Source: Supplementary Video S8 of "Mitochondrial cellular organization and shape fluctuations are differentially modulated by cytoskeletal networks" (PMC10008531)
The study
The authors use cultured Xenopus laevis melanocytes, large, thin, adherent pigment cells, and selectively perturb microtubules, F-actin or vimentin filaments. They then examine the organization, shape, shape fluctuations and movement of mitochondria.

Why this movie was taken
It is the vinblastine example in a set of movies, one per condition (control, nocodazole, latrunculin-B, mutant vimentin, vinblastine), that accompany representative trajectories of single mitochondria. Vinblastine (10 nM, 30 min incubation) was used to perturb microtubule dynamics without the depolymerization sought with nocodazole. Green: microtubules, labelled by stably expressed EGFP-XTP, a Xenopus tau-like protein. Red: mitochondria, stained with MitoTracker Deep Red FM. Single panel, live confocal imaging, 150 frames at 0.90 frames/s (about 1.1 s apart, about 2.8 min in total). Pixel size 0.063 µm; scale bar 5 µm. No clock is printed.

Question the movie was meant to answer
How do individual mitochondria move and change shape over seconds to minutes when microtubule dynamics are perturbed with vinblastine, and how does this compare with untreated cells?

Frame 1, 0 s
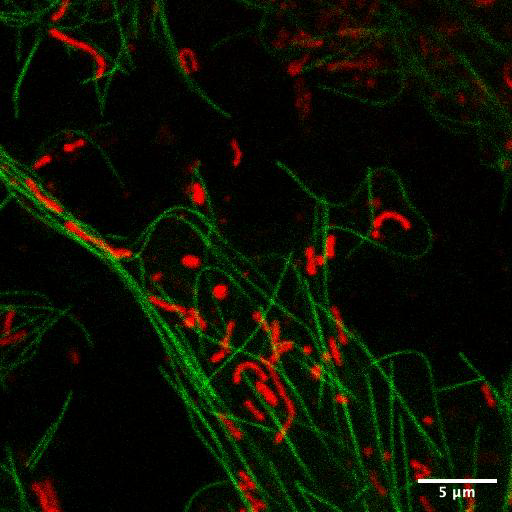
These melanocytes hold their mitochondria in a composite cytoskeleton. Microtubules serve as tracks on which kinesins and dynein pull the organelles in opposite directions, while F-actin and vimentin, both unlabelled here, add anchorage and confinement. A mitochondrion is a flexible tube, so its bends can report motor pulling, pushing by moving filaments, or crowding. In other cells, nanomolar vinblastine slows growing microtubule ends; net polymer changes little near 1 nM but can shift toward disassembly at 10–100 nM (PMC6345402). The experiment therefore asks whether mitochondria move and deform differently when the tracks remain but turn over less.

After the 30 min treatment, EGFP-XTP still marks long microtubules, so the network has not been dismantled, though XTP, as a tau-like protein, may itself help stabilize them, and some polymer loss cannot be excluded. Many filaments run together in a thick bundle that fans out into straighter single ones, and elongated mitochondria lie along it. Elsewhere microtubules curve into arcs and wide loops, which suggests they are bent by motors or confined by the cell edge. The mitochondria are mostly separate short rods and spots, with some hooks, one tube folded into a hairpin against a single microtubule, and one long sinuous tube. Several have no visible microtubule beside them, though their tracks may lie outside the optical section. One frame cannot show which are moving, or that vinblastine caused these shapes.

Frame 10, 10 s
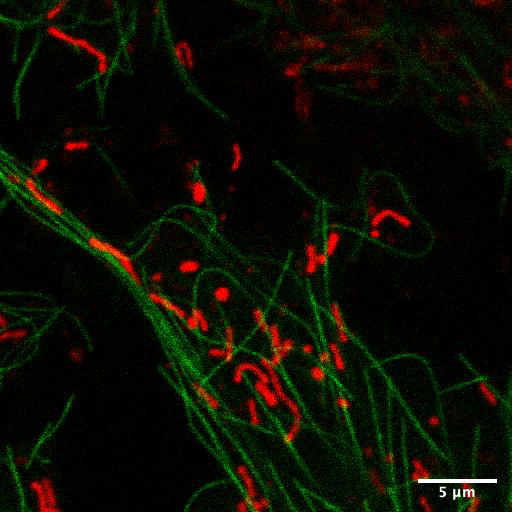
Motors still move mitochondria along the vinblastine-treated microtubules, and they do so in both directions within one bundle. A long mitochondrion slides about 2 µm down the neck of the bundle toward the fan, while a shorter rod farther along travels steadily the opposite way by roughly 2.5 µm. These opposed runs, at about 0.2 µm/s, rule out drift of the whole cell. They fit kinesin- and dynein-driven transport, but filament polarity is unmarked, so neither run can be assigned to a motor.

The long mitochondrion's front end hesitates where a curved microtubule leaves the bundle. It first lies along that side branch, swings onto the bundle, briefly forks with one prong toward each track, then follows the bundle again. Probably motors on both filaments are pulling on the same flexible tip.

Most other mitochondria only jiggle, pivot or bend: short rods rotate in place, and the arc inside the microtubule loop becomes more angular. Anchorage or crowding may hold them. Microtubules shift sideways but persist.

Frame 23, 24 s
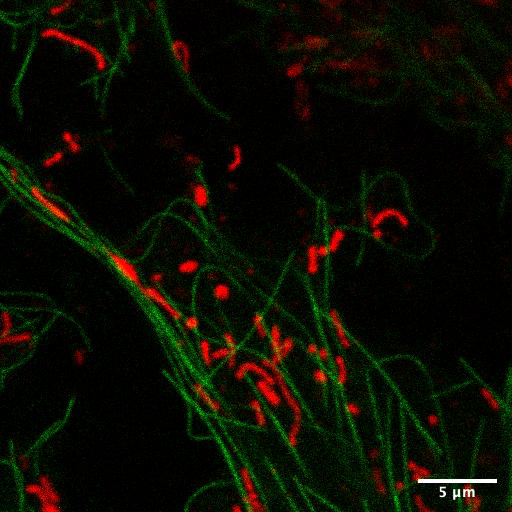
The long mitochondrion in the bundle now compresses along its own axis, because its front stalls while its rear keeps advancing. The prong on the side branch reappears briefly and withdraws. The rear then closes up by about 1.4 µm, leaving a shorter, thicker body. Probably motors still drive the rear while the front is blocked, perhaps by the mitochondrion ahead, which creeps toward it until their tips almost touch. Fusion cannot be judged from this, and some shortening could be tilt out of the optical section.

Transport elsewhere is intermittent. A short rod that only pivoted against a round mitochondrion beside the bundle breaks away after about 20 s, covering roughly 2–3 µm in 4 s, faster than the earlier runs. This suggests release from a tether or from opposing motors.

The arc inside the loop becomes rounded again, and a kinked tube elsewhere smooths, so these bends are reversible. A microtubule bows out from the bundle's edge into a sharp kink: vinblastine-treated filaments still buckle under force.

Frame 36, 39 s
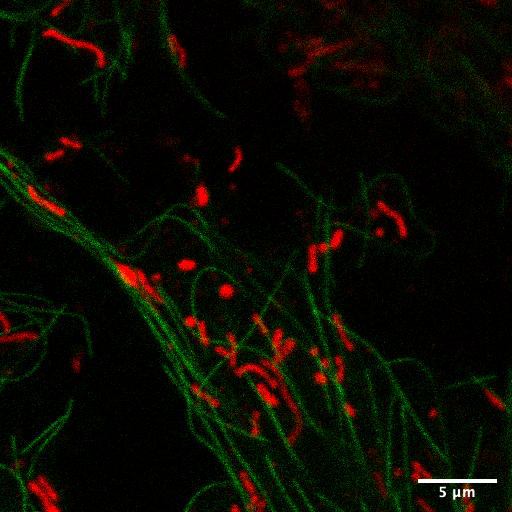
Two mitochondria meeting in the bundle's neck now pass side by side, so their near-contact has not led to visible end-to-end fusion. The one nearer the fan pulls away from the round mitochondrion at its rear and slides about 1.5 µm toward the neck, mostly between 29 and 34 s, until it lies alongside the stalled, compressed one. Probably each is carried on its own filament within the bundle. The compressed mitochondrion does not advance, and its rear closes up slightly more, so a tip-to-tip collision alone no longer explains the stall; opposing motors or a tether could also hold its front. Another short rod moves about 1 µm toward the round mitochondrion.

Inside the microtubule loop, the arc unrolls into a gently wavy rod as one end swings free, perhaps because a constraint was released. The hooked mitochondrion also becomes compact, though it may have tilted. The buckled microtubule loses its sharp kink by 34 s and lies closer to the bundle: under vinblastine, buckling remains reversible.

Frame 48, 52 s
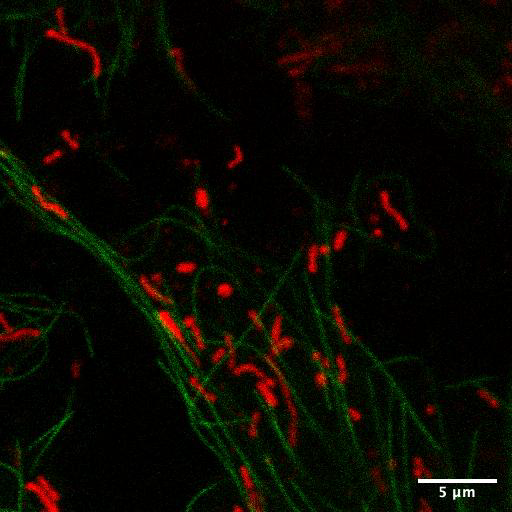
The stalled, compressed mitochondrion breaks free and resumes its run toward the fan, so the block was temporary and its microtubule remains a usable track under vinblastine. It barely moves until 41 s, then covers about 2.5 µm by 46 s, near 0.5 µm/s, before slowing to roughly 0.2 µm/s. It also lengthens from about 2 to 4 µm, with a thin front drawn out ahead of a thick rear. This reverses the earlier compression and probably reflects motors pulling the leading end while the bulky rear lags, though tilt could contribute. Its neighbour stays nearly in place and the two separate cleanly, which argues against lasting fusion.

The hooked mitochondrion, folded against a single microtubule, begins to unfold. From about 42 s its free limb creeps along the filament by roughly 1 µm, at about 0.1 µm/s, while its bend stays near the starting point, so motors probably pull one end of the tube.

Most others deform without travelling. Another mitochondrion in the neck kinks into an S, the arc in the fan becomes wavy, and the long sinuous tube's curled end straightens. Away from the bundle, a rod swings against a bent tube, creating an apparent branch; contact or overlap explains this as well as fusion.

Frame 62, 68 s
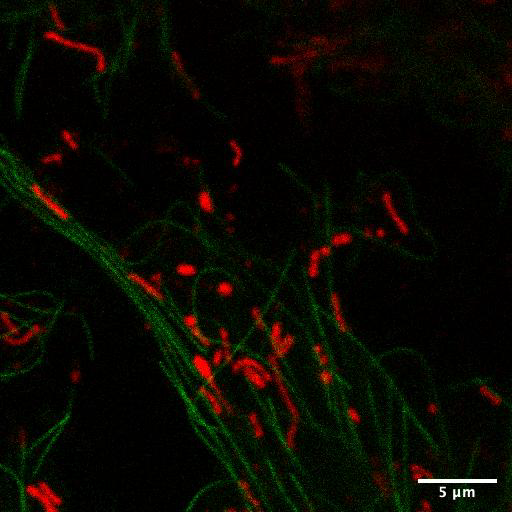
The mitochondrion freed from its stall keeps travelling toward the fan, covering about 3.5 µm at about 0.2 µm/s. It no longer stretches: its thin front and bulky rear advance equally, so probably the pulling force is now transmitted along the whole tube. Its front slides alongside a slower mitochondrion moving the same way, without either one blocking the other.

Transport in the fan remains bidirectional. One rod creeps about 0.8 µm back toward the loop, while a neighbouring rod runs away from it around 60 s and can no longer be followed. The thick rod below the arched mitochondrion slips back about 1 µm to nest in its curve; their contact does not establish fusion.

The folded mitochondrion beside a single microtubule finishes unfolding by about 62 s and lies along the filament as a slender rod of nearly 3 µm, close to the contour length it had when folded. This fits a folded tube being pulled straight rather than a new organelle entering view. Other bends relax too: the S-shaped mitochondrion in the neck straightens. The apparent branch away from the bundle shows a narrow gap, favouring contact over fusion. At the fan's outer edge, an arched microtubule simply keeps its broad curve.

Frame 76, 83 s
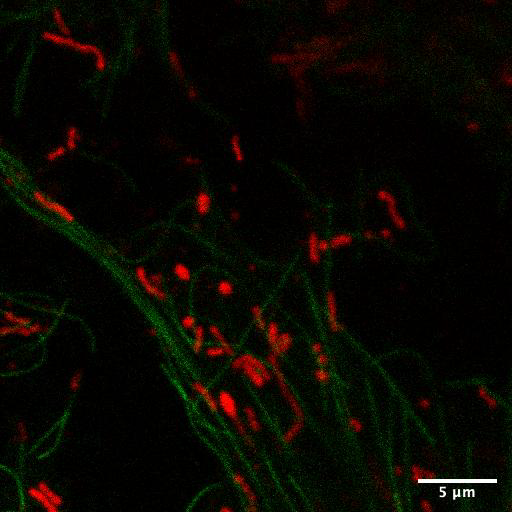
The bulky mitochondrion overtakes its neighbour in the fan in stop-and-go fashion. It runs about 1.7 µm between 70 and 76 s (roughly 0.3 µm/s), nearly pauses until 81 s, then edges forward again. The neighbour, which had been moving the same way, slips back about 0.4 µm. Drift or sliding of the whole bundle cannot explain these opposite movements; probably each is held by motors on a different filament.

Short mitochondria between the bundle and the arched one mainly reorient. One swings from upright to nearly crosswise within about 5 s, and a rod separates visibly from the round mitochondrion it touched and turns upright; simple loss of contact explains this as well as fission.

Bending also returns. The rod inside the microtubule loop hooks at one end after 76 s, and the sinuous tube folds into a sharper elbow, so local forces persist. Away from the bundle, the rod of the apparent branch slides along the nearly stationary tube, further favouring contact over fusion. The main tracks persist.

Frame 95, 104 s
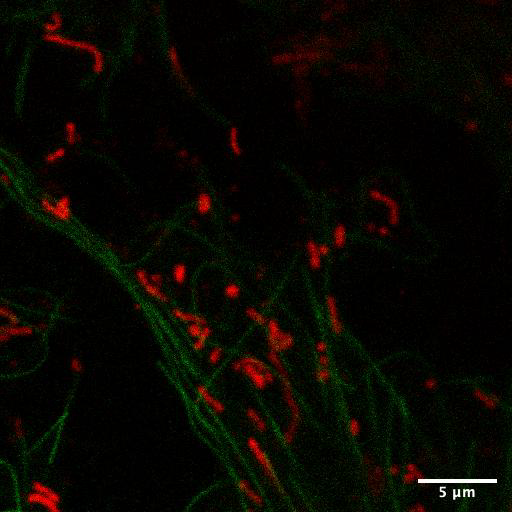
The overtaking mitochondrion keeps running toward the fan, which shows that its tracks still support transport over several micrometres under vinblastine. It covers about 4 µm at a mean of 0.2 µm/s, with quicker bursts before 87 s and after 98 s. Around 102–104 s its bulky body thins into a slender rod, as its rear edge shifts back by nearly half a micrometre while its front still advances. Probably its contents redistribute lengthwise as both ends are pulled or the rear is released, although tilt could contribute. Its neighbour barely shifts.

Transport in the opposite direction continues too: a rod between the bundle and the arched mitochondrion swings against the round one, then slides past it toward the neck, just over 2 µm in all. The T shape they briefly form therefore looks like contact, not fusion. Far from the bundle, a round mitochondrion sitting at the faint end of a separate microtubule moves about 1 µm outward while more of that microtubule becomes visible behind it. Motor transport, or pushing by a growing or sliding filament, could each do this.

In the neck, a straight mitochondrion folds into a V from 93 s, consistent with compression between opposing forces. The rod inside the microtubule loop straightens by 90 s and arcs again by 101 s, while the sinuous tube's elbow opens into a smooth curve. Shape fluctuations thus remain reversible and local, even in mitochondria that hardly travel.

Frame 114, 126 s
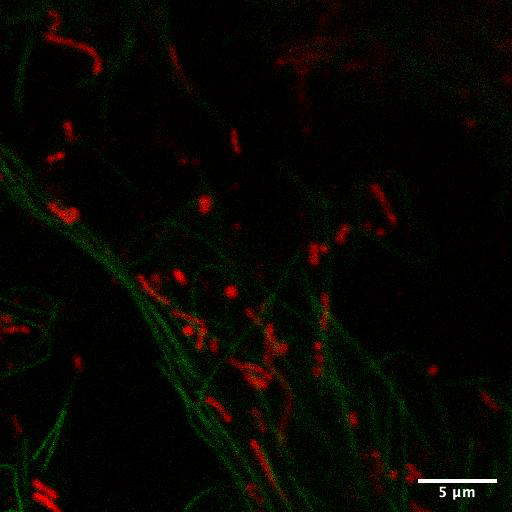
Mitochondrial transport enters a quiet phase while shape changes continue. No rod in view makes a clear multi-micrometre run: those in the fan shift less than about 1 µm in 22 s. Their tracks persist, so track loss is an unlikely cause; balanced motors or tethering may hold them.

Some motion now belongs to the network. In the fan, a rod turns and shifts sideways by roughly half a micrometre as the adjacent microtubules move the same way, and a beaded mitochondrion below it shifts too. Probably the filaments carry their attached cargo, although the mitochondria could also be pulling them.

Bends relax locally. The rod inside the microtubule loop stays curved until about 116 s, then straightens by 122 s. The V-shaped mitochondrion in the neck closes into a compact, bulb-ended rod, and the arched one flattens over its thick neighbour. Beside the bundle, a round mitochondrion draws clear of a hooked tube, favouring contact over fusion. The tube beyond the arch dims as it bends, probably leaving focus.

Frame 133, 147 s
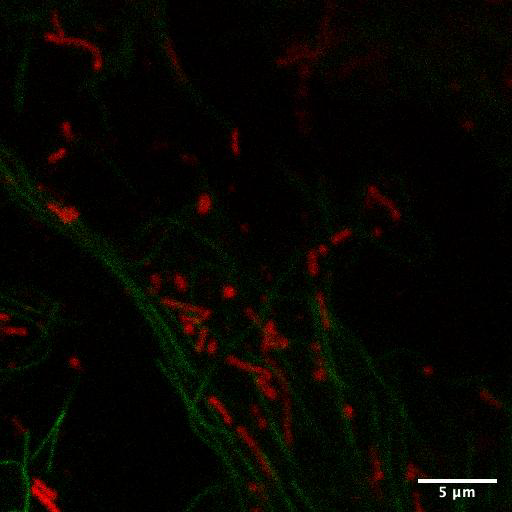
Directed transport resumes after the quiet phase, so the pause was reversible and the vinblastine-treated tracks remained usable. A slender rod at the bundle's edge stays put until 136 s, then jumps about 2 µm away from the neck by 140 s (about 0.5 µm/s) and stops alongside the hooked tube. Meanwhile, a long rod in the fan backs about 1 µm toward the neck, mostly between 136 and 143 s, while its neighbour hardly moves. These differences rule out bulk drift; probably each rod was released from a tether or from balanced motors.

The thick mitochondrion slips about 0.7 µm out of the arched one's curve by 129 s, showing they can shift separately, although their ends later touch again. The curved tube beyond them straightens and becomes clearer, which supports the earlier defocus interpretation. Inside the microtubule loop, a faint small mitochondrion leaves its place near a brighter spot after 133 s and draws up against one end of the rod by about 140 s. The rod itself bends only slightly, so the hook they form is two organelles in contact or overlap. A gap appears in the hooked tube at 147 s, but tilt or overlap could mimic fission.

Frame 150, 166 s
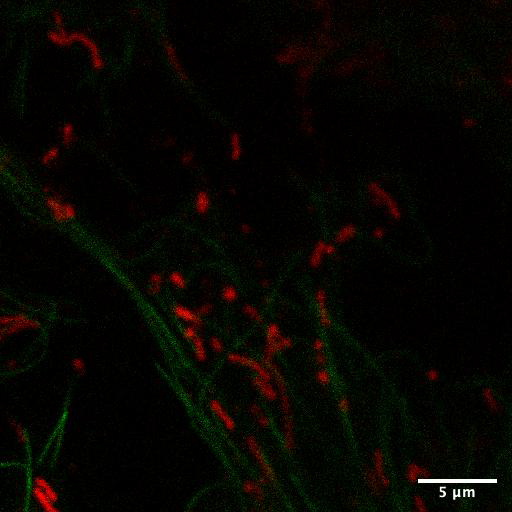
Vinblastine-treated mitochondria again reshape more than they travel. At the bundle's edge, the slender rod that had jumped now pivots across its neighbours, forming a brief X and then a Y, and ends as a shorter, thicker body by 162 s. Partial tilt out of the section could explain this shortening. Fragments beside the earlier gap realign into a nearly continuous bent tube, so neither fission nor fusion is established.

Transport is limited. The long rod in the fan draws its rear edge about 1 µm away from the neck by 156 s while its front advances less than half as far, so it shortens or tilts more than it runs. Its neighbour advances only slightly.

Three small mitochondria in a row along a fan microtubule keep their order and spacing, as they have since early in the movie, which suggests they are held there; links too faint to detect could still join them. The arched mitochondrion curves again over its thick neighbour, and inside the microtubule loop the faint small mitochondrion stays pressed against the rod, giving the pair a wedge shape. The main tracks persist to the end, so their survival alone does not ensure continuous transport; probably tethering and opposing motors still set when each mitochondrion moves.

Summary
Motors, microtubules and unlabelled anchors probably together set how these mitochondria move and bend. Under vinblastine the main EGFP-XTP-marked tracks persist to 166 s. Their dimming is probably photobleaching, since the mitochondrial dye fades too, so it is not evidence of depolymerization. By 10 s, mitochondria run both ways within one bundle at about 0.2 µm/s, so whole-cell drift cannot explain transport.

One long mitochondrion stalls and compresses by 24 s, then breaks free after 41 s. It stretches from about 2 to 4 µm by 52 s and travels some 13 µm into the fan by 102 s, at a mean near 0.2 µm/s, passing a neighbour. Runs are scarce from 104 to 126 s, resume with a roughly 0.5 µm/s jump at 136–140 s, then become limited again.

Most other mitochondria pivot, bend and straighten in place: over intervals of 10–22 s a typical one shifts only about 0.2 µm, and no more than two of roughly 30 move over 1 µm. Bends often reverse within tens of seconds, as in the rod inside the microtubule loop, and one folded mitochondrion unfolds along its microtubule. Motor pulling, tethering and filament movement probably all contribute. Contacts are frequent, but no fusion or fission is established.

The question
The movie answers this partly. Under vinblastine, a few mitochondria alternate pauses with directed runs, typically 0.2–0.5 µm/s over 1–4 µm and once over more than 10 µm, while most wobble locally. The frames at 39, 52, 68 and 104 s show stalling, release, stretching and overtaking; those at 83–122 s show the loop rod bending and straightening repeatedly. Transport and deformation therefore continue on persistent tracks.

The movie cannot show how this compares with untreated cells, because it contains no control and only one field. Nor does it verify that microtubule dynamics were suppressed. One faint microtubule away from the bundle seems to extend by about 2 µm in roughly a minute, but growth, sliding and entry into focus cannot be told apart. Tilt out of the thin section also limits length measurements.

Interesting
A mitochondrion folded into a hairpin beside a single microtubule at 0 s narrows by 39 s. Its free limb then creeps along the filament from about 42 s, and it lies there as a slender, roughly 3 µm rod by 62 s. Its contour length is about the same before and after, so motors may have pulled the fold open from one end. I am fairly confident of the unfolding, less of the motor. Fast volumetric imaging, with and without acute motor inhibition, would test this.

The bundle mitochondrion shortens and later lengthens while its ends move unequally. In the same cell type, with actin depolymerized but no vinblastine, about 80% of retrograde runs shorten the mitochondrion, its rear outpacing its leading tip (PMC6013701). The compression could therefore reflect loaded dyneins at the front, opposing motors or a releasable tether. I am fairly confident in the unequal motion, less in the mechanism, because polarity is unknown and the later travel was in the same direction without shortening. Labelled vimentin and motors, with volumetric tracking, could separate these.

Opposite runs share one bundle. They could use opposing motors on parallel filaments, or one motor type on antiparallel filaments. I am confident in the motion; polarity is unknown. EB1 comets in untreated cells could map polarity, and selective kinesin or dynein inhibition under vinblastine could identify the motors.

